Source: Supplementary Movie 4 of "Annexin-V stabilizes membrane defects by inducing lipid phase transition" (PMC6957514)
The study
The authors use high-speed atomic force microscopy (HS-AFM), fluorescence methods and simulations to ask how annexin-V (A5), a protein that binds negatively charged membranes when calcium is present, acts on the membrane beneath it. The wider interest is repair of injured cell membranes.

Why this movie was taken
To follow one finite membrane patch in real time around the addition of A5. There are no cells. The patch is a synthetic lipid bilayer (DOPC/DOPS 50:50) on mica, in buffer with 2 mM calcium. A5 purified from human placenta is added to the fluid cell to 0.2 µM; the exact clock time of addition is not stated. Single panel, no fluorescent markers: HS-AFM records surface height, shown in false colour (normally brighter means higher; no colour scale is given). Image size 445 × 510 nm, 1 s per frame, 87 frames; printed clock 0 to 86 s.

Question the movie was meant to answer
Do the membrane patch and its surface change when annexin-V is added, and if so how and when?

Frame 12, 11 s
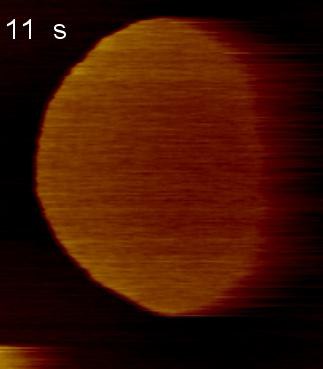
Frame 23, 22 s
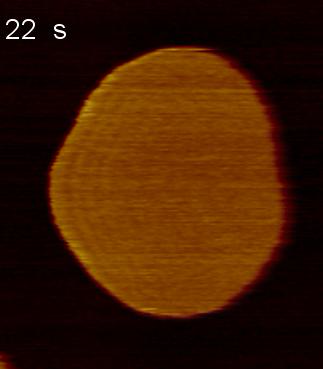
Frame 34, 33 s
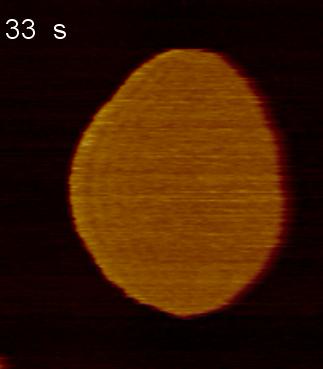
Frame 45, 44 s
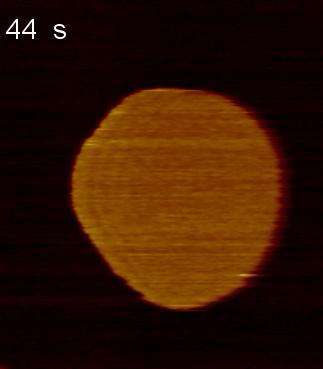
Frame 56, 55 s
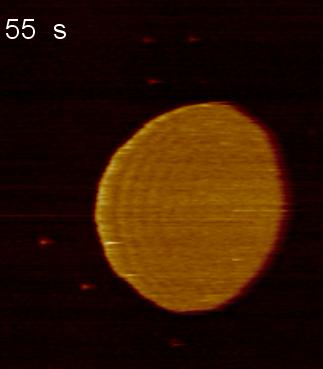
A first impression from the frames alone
The lost area is not matched by thickening, so lipid is unaccounted for. Seen: the footprint falls by over 40%, yet apparent membrane height is flat until a small step at 48-49 s, and no lipid debris is seen around the patch while most of the area is being lost. Established: at roughly constant lipid volume, a 44% smaller sheet should be about 1.8 times as thick, and fluid-to-gel packing usually saves much less area. Inference: some lipid has left, perhaps dissolved as A5-lipid complexes, carried off by the tip, or spread as an undetected film on mica.

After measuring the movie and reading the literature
Shrinking membrane patch seems to lose lipid
In one recorded membrane patch, adding annexin-V was followed by a 44% loss of area with almost no thickening, so lipid has probably left the patch; the paper plots both measurements and admits shedding is possible, but no released lipid was measured.

Three tests that would settle this could not be run: there is no lipid label or buffer assay, no control with the tip lifted, and no second movie of annexin-V reaching a bare patch. What follows rests on 1 of 1 whole patch.

The observation holds. A DOPC/DOPS patch is near 104,000 nm2 in clean frames before addition, falls to about 65,000 by 47 s and 58,000 by 54 s, then nearly stops. Apparent height stays at 3.13-3.19 nm until a step to about 3.3 nm near 49 s, when some 85% of the loss is over. Conserved volume would then need 5.1 nm, and 5.8 nm at the end. My heights are display colour scaled to the paper's value; its own histograms agree.

The lipid is not visible nearby. In the frames sampled no roll or fold appears, although the left rim brightens at 49 and 55 s. Vacated mica is about 0.06 nm brighter than never-covered mica: far below a monolayer, but not zero. So the first reader's "film" is excluded only as a continuous layer.

Ordering alone is a poor account: the step saves about 6% of area, and simulations under much denser calcium reach 15%. I put net lipid loss at about 75%. Evidence the other way: closed GUVs without edges are reported to shrink, AFM height can shift with force, and in Movie 5 gaps did not widen with mobile A5 present, though added vesicles confound this.

The route is untested. Retreat is lopsided, up to 121 nm at upper left. But in 20-46 s every direction retreated somewhat, and only one mica spot persists through 49-60 s as a reference. Tip assistance fits this, if the scan runs as inferred. Movie 3, without A5, also shrinks by 0.17% per second, 4-12 times slower than here. That is one control patch in a separate recording.

The core is already in print. The source paper plots both curves, calls the cause unclear and says lipid shedding cannot be excluded; a reviewer proposed stripping from the edge. Only the explicit balance, vacated-mica comparison and lopsided retreat were not found there. Elsewhere, A5 rolls patches up with lipid retained, A6 folds and shrinks islands, and a peptide erodes edges.

The decisive test is labelled lipid in patch and buffer, with the tip lifted during addition.

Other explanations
1. Ordering alone (the paper's preferred reading). For: Laurdan order rises, lipid diffusion slows, GUVs shrink, height steps up. Against: flat height during about 85% of the loss; 5.8 nm would be needed. About 10%.
2. Tip removal or pushing alone. For: the loss is lopsided, at left and upper edges, the climbing side if the fast scan shown runs left to right (inferred); the Movie 3 patch moves right and up and slowly shrinks without A5. Against: no loss at 0-5 s; control rate 4-12 times lower; low force stated in Methods. About 7%; as helper to A5, about 35%.
3. Roll-up or folding. For: A5 rolls patches from discrete edge points. Against: there the lipid stays in visible rolls, and the mica-bound bilayer did not roll; none seen here. Rolls detaching into buffer are not excluded; counted inside shedding.
4. Film spread on mica. For: vacated mica is about 0.06 nm brighter. Against: far less than a monolayer; sparse lipid is not excluded. About 5%.
5. Drift, scale change or threshold artefact. Against: area steady before and nearly so after; fixed and per-frame thresholds agree. About 3%.

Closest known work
Nearest: PMC6957514 (opened, the source): same movie, both curves, shedding conceded. Left as new: only the explicit volume deficit, the vacated-mica comparison and the lopsided retreat, for one patch.
PMC6037701 (opened, Boye 2018): A5 rolls up patches from discrete edge points, time constant 1.9 s; lipid fluorescence is conserved in the rolls. Same protein and free edges; different in that lipid stays visible and patches lie on a primary bilayer.
PMC5696365 (opened): A6 folds edges and shrinks membrane islands, with folds up to a micron high; different annexin, visible folds.
PMC12735085 (opened): Pep-1 peptide erodes patch edges by detergent-like lipid extraction; different agent, visible particles.
PMC6255864 (opened): HS-AFM of A5 binding; the passages found do not mention shrinkage.
PMC9778525 and PMC8217563: seen in search only.

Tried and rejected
Threshold artefact: fixed and per-frame thresholds agree in well-levelled frames; the fixed one fails at 4 and 11-12 s, and disturbed frames (4 s and 6-12 s) were set aside. The +864 nm2/s slope for 0-7 s in a check comes from a failed mask at 4 s.
Film left behind: no continuous film, but a small positive offset.
Rims or rolls: none seen in sampled frames, but the rim is brighter at 49 and 55 s.
Drift: only one mica spot persists from 49 to 60 s (rows 77-81, columns 142-152), while the left edge moves 81 to 95 px from 49 to 54 s. Other spots at 49-51 s could not be matched reliably, and before 48 s there is no independent marker. Part of the right-edge advance may be drift, tip push or trailing-edge smear.
Movie 5 gaps fall from 69,000 to 30,000 nm2 at 99-260 s: no widening, confounded. Movie 6 gaps: 2,100-9,200 nm2 with no clear trend (pixel area taken as 1 nm2), not used.
Perimeter against area dependence: too irregular to tell.

